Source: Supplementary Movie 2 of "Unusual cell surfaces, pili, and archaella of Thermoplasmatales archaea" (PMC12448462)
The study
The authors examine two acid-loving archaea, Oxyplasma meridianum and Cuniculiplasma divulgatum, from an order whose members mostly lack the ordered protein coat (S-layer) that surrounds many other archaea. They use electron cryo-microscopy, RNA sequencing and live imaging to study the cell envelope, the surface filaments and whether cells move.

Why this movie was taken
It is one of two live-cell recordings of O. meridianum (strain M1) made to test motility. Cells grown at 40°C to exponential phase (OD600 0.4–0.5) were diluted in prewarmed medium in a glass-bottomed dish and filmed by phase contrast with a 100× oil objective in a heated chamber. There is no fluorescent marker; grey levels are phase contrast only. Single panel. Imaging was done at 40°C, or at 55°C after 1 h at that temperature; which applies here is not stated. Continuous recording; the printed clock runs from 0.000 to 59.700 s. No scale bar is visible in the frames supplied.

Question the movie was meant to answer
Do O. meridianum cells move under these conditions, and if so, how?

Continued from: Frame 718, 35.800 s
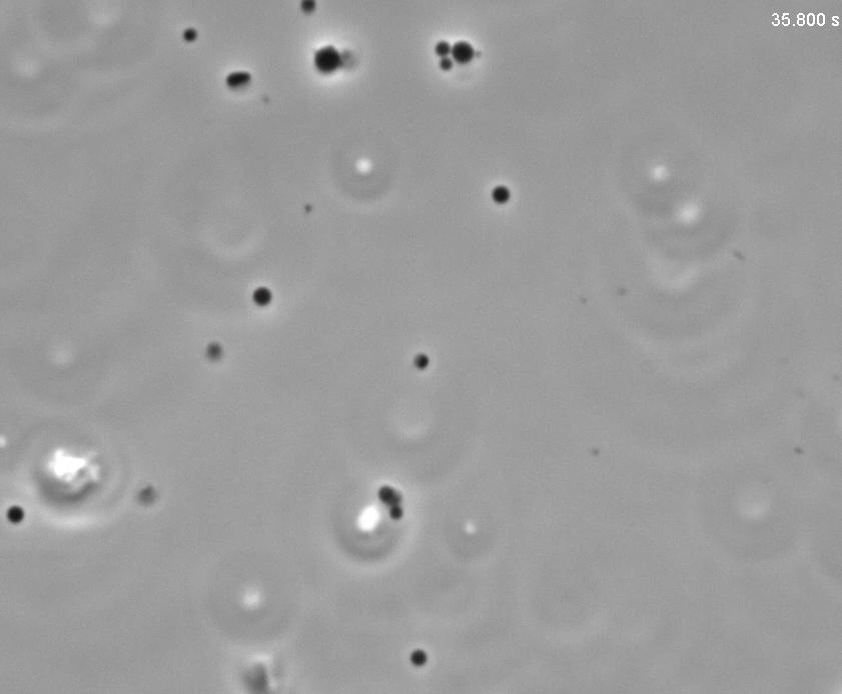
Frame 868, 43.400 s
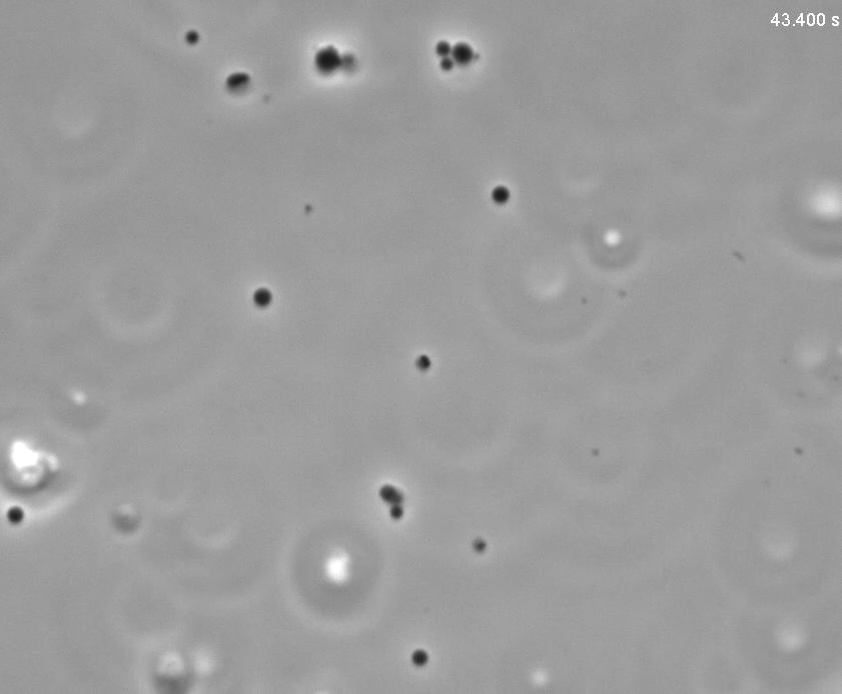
The swimmer keeps going, and its path now closes into one broad loop. The bright-centred cell seen at 35.8 s comes back into focus below the upper trio by 36.6 s, turns there, sharpens again by 38.5 s, then sweeps past the central cluster, crossing its own earlier track at about 41.5 s. It turns bright-centred again, passes a lower attached coccus by 42.2 s and leaves the field just beyond it at about 42.8 s. That is some 45 cell diameters in 7 s, mostly at 5–9 per second, while the large aggregate drifts only two to three in the whole interval.

The cell has made roughly one full turn, always bending the same way, in two curves joined by straighter stretches. Steady propulsion fits this better than random steps. In other microbes, a rotating filament and counter-rotating body curve the path near a surface; here some straight stretches also lie in focus, so nearness to the glass alone does not explain the bends.

The second moving cell ends its outward travel at about 37.3 s, turns back toward the aggregate, slows and blurs; from here diffusion could explain it. The attached cocci hold, and the two-lobed body still pivots.

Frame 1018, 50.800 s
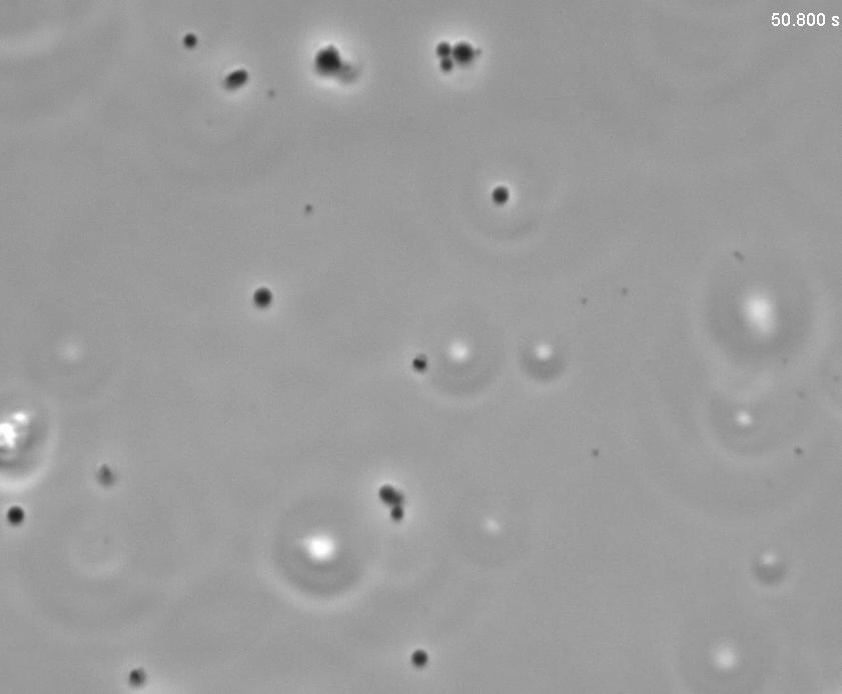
The swimmer has left the field, and no remaining cell repeats its sustained run. A blurred cell beyond the lower attached coccus is a different one: it was visible together with the swimmer and merely drifts out of view. At the swimmer's speed, another cell would take several seconds to cross the field, so one near focus should have been noticed. Motility therefore appears rare at any one moment, whether few cells carry working archaella or cells swim intermittently.

The suspended cells behave as flow plus diffusion predicts. Two blurred cells and a large body on the far side share a heading, covering some six to eight cell diameters in 7.4 s. A small cell below the central trio wanders within about three diameters, blurring and sharpening. Another reaches the edge of the bright aggregate by 48.4 s, then separates and comes into focus by about 49.5 s, so any contact did not hold.

The trio and two-lobed body change orientation in place, showing flexible anchorage, while the attached cocci hold.

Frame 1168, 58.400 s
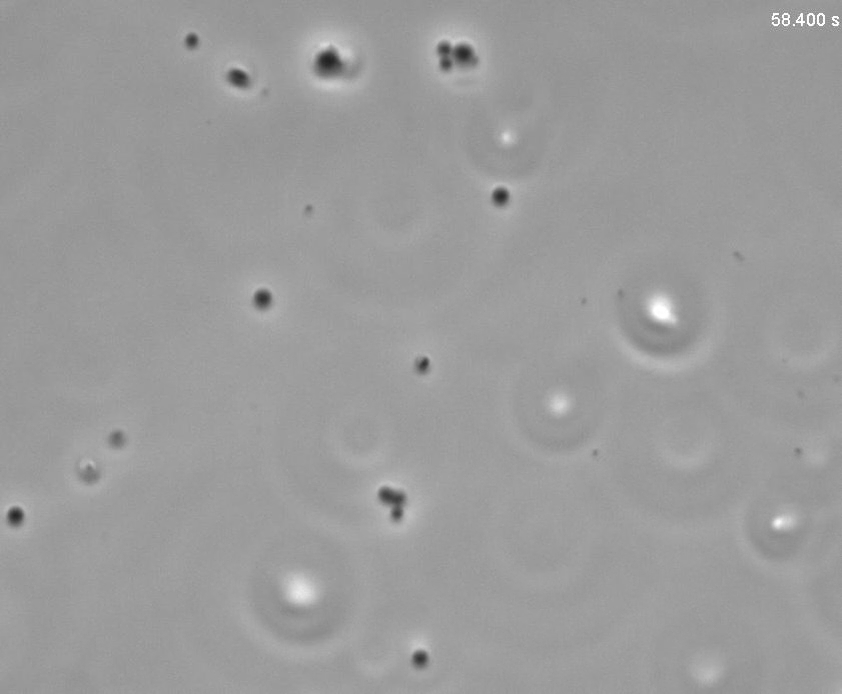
No cell swims in this last stretch, so the population is again mostly passive. At the earlier swimmer's 5–9 diameters per second, a run near focus should have stood out; the large far-side aggregate instead drifts about five to six diameters in 7.6 s.

Encounters among suspended cells leave no lasting bond. Two small cells near the left-hand attached coccus draw together, overlap at 55.8 s, perhaps at different depths, and are apart again by 57.1 s. Another blurred cell passes from one side of the upper central coccus to the other, about three diameters in 1.2 s, then moves off beyond it. Such short, turning steps fit diffusion.

Both large bright bodies resolve into several lobes while drifting, then become compact again, supporting tumbling multicellular aggregates. The two-lobed body still rocks, and the attached cocci hold.

The movie therefore shows that *O. meridianum* can very probably swim: one looping cell is convincing, and two shorter runs support it. It cannot show whether the others lack archaella or keep them idle.

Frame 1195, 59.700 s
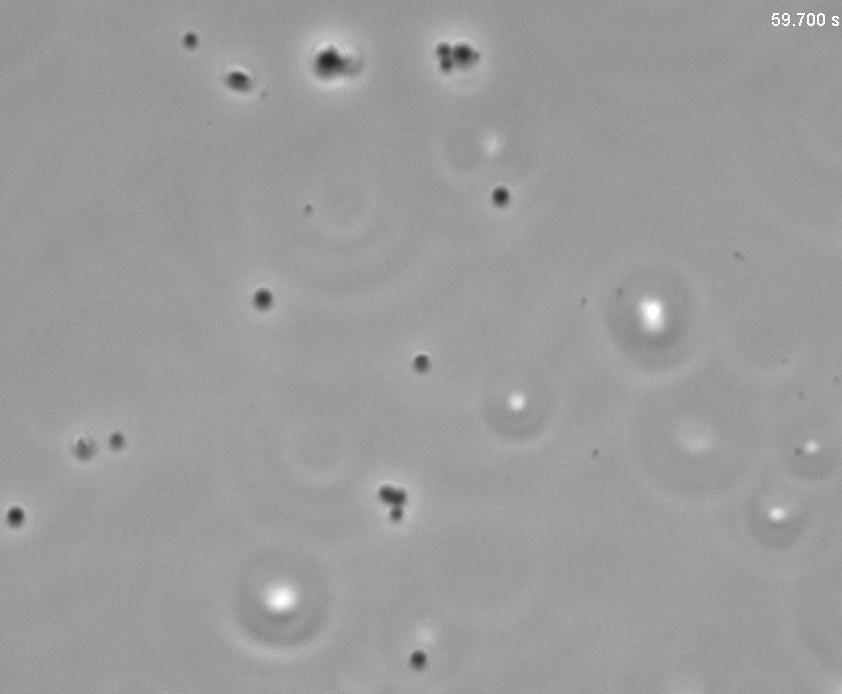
The suspended cells end the movie as they spent most of it, jostled and slowly carried, with no new swimming run. The smaller bright-centred body right of the central trio moves farthest, about two diameters with the stream in 1.3 s, but it briefly backs up at 59.2 s, as random steps added to flow would produce. The two large aggregates drift about one diameter or less.

The pair near the left-hand attached coccus comes closer again without touching: one cell moves about a diameter and darkens as it nears focus, while its partner also sharpens. Another blurred cell hovers beside the lowest attached coccus, shifting by less than a diameter, so neither meeting shows adhesion. The attached cocci and trio hold, and the two-lobed body only tilts.

The answer therefore rests mainly on the one cell that swam for about 16 s and closed a loop, with two shorter runs in support: *O. meridianum* can very probably swim, most likely with archaella. Isolated attached cocci shift by well under a fifth of a diameter over the minute, so no twitching appears on this time scale. The movie shows neither the filament nor why so few cells swim.

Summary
*O. meridianum* lives here as three coexisting groups: attached cells, passively suspended cells and, rarely, swimmers. Most sharp cocci keep their places from 0 to 59.7 s, probably held to the glass by the envelope or adhesive pili. The central trio and two-lobed body pivot in place, so their anchorage is flexible. Suspended cells and aggregates drift at well under one diameter per second while thermal motion makes small cells zigzag and change depth. One loose cluster lay beside a fixed coccus at 14.1 s, had rolled out of focus by 23.6 s and later drifted away, so it never adhered firmly.

A corner cell covered about 13 diameters in 2.5 s from 12.6 s, with the stream but far faster than it, and very probably swam. From about 26.5 s until it left the field at about 42.8 s, one coccus traced a broad loop of some 100 diameters, mostly at 5–9 per second and partly against the stream. A membrane motor rotating an archaellum probably drove it. A second cell moved about nine diameters in 2.7 s from 30.9 s, obliquely against the stream, and probably swam too. After 42.8 s no similar run appeared.

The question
The movie answers mostly yes. At least one cell very probably swims: its run from about 26.5 to 42.8 s, especially the stretch against the stream at 33.8–35.8 s, is too fast and persistent for diffusion plus slow flow. It shifts 10–15 diameters in 2 s, while passive bodies rarely exceed four and a half. Its path can be followed through the changes of focus, and the authors circle the same cell repeatedly. Two shorter runs point the same way. Most other cells hold still, drift or jitter, so swimming is uncommon here at any moment.

How it swims is not shown. Smooth travel through changing depths fits a rotating archaellum better than pilus-driven twitching on glass, and isolated attached cocci creep by well under a fifth of a diameter in the minute, but no filament is visible. The strain carries filaments resembling pili or archaella and grows between 15 and 52.5°C, best at 40°C (PMC11349054), so 55°C would be above its growth range. The unstated temperature prevents any conclusion about heat activation.

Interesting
First, the swimmer keeps bending the same way and makes about one full turn in two curves joined by straighter stretches. A rotating filament and counter-rotating body near glass could cause this, or an off-centre filament could. One straight stretch came while it was out of focus, as a surface effect predicts, but others came in focus. I am confident of the curve but unsure of its cause. Three-dimensional tracking near and far from the surface would test it: a surface effect should fade with distance.

Second, few cells swim at once, and two of the three runs slowed after a few seconds. Archaella may be made by a subset or used intermittently, or shear or chamber conditions may have stopped others. Rarity is clear in this field but rests on one sample. Long tracks at both temperatures, matched to filament labelling or electron microscopy of the same population, would separate these options.

Third, the two-lobed body rocks back and forth for a minute while staying put, and other joined groups pivot. This suggests few, compliant contacts, perhaps pili, and possibly an unfinished division. Rocking is clear; the tether is a guess. Membrane and DNA staining would test division, while pilus mutants, if obtainable, or controlled flow would test anchorage.

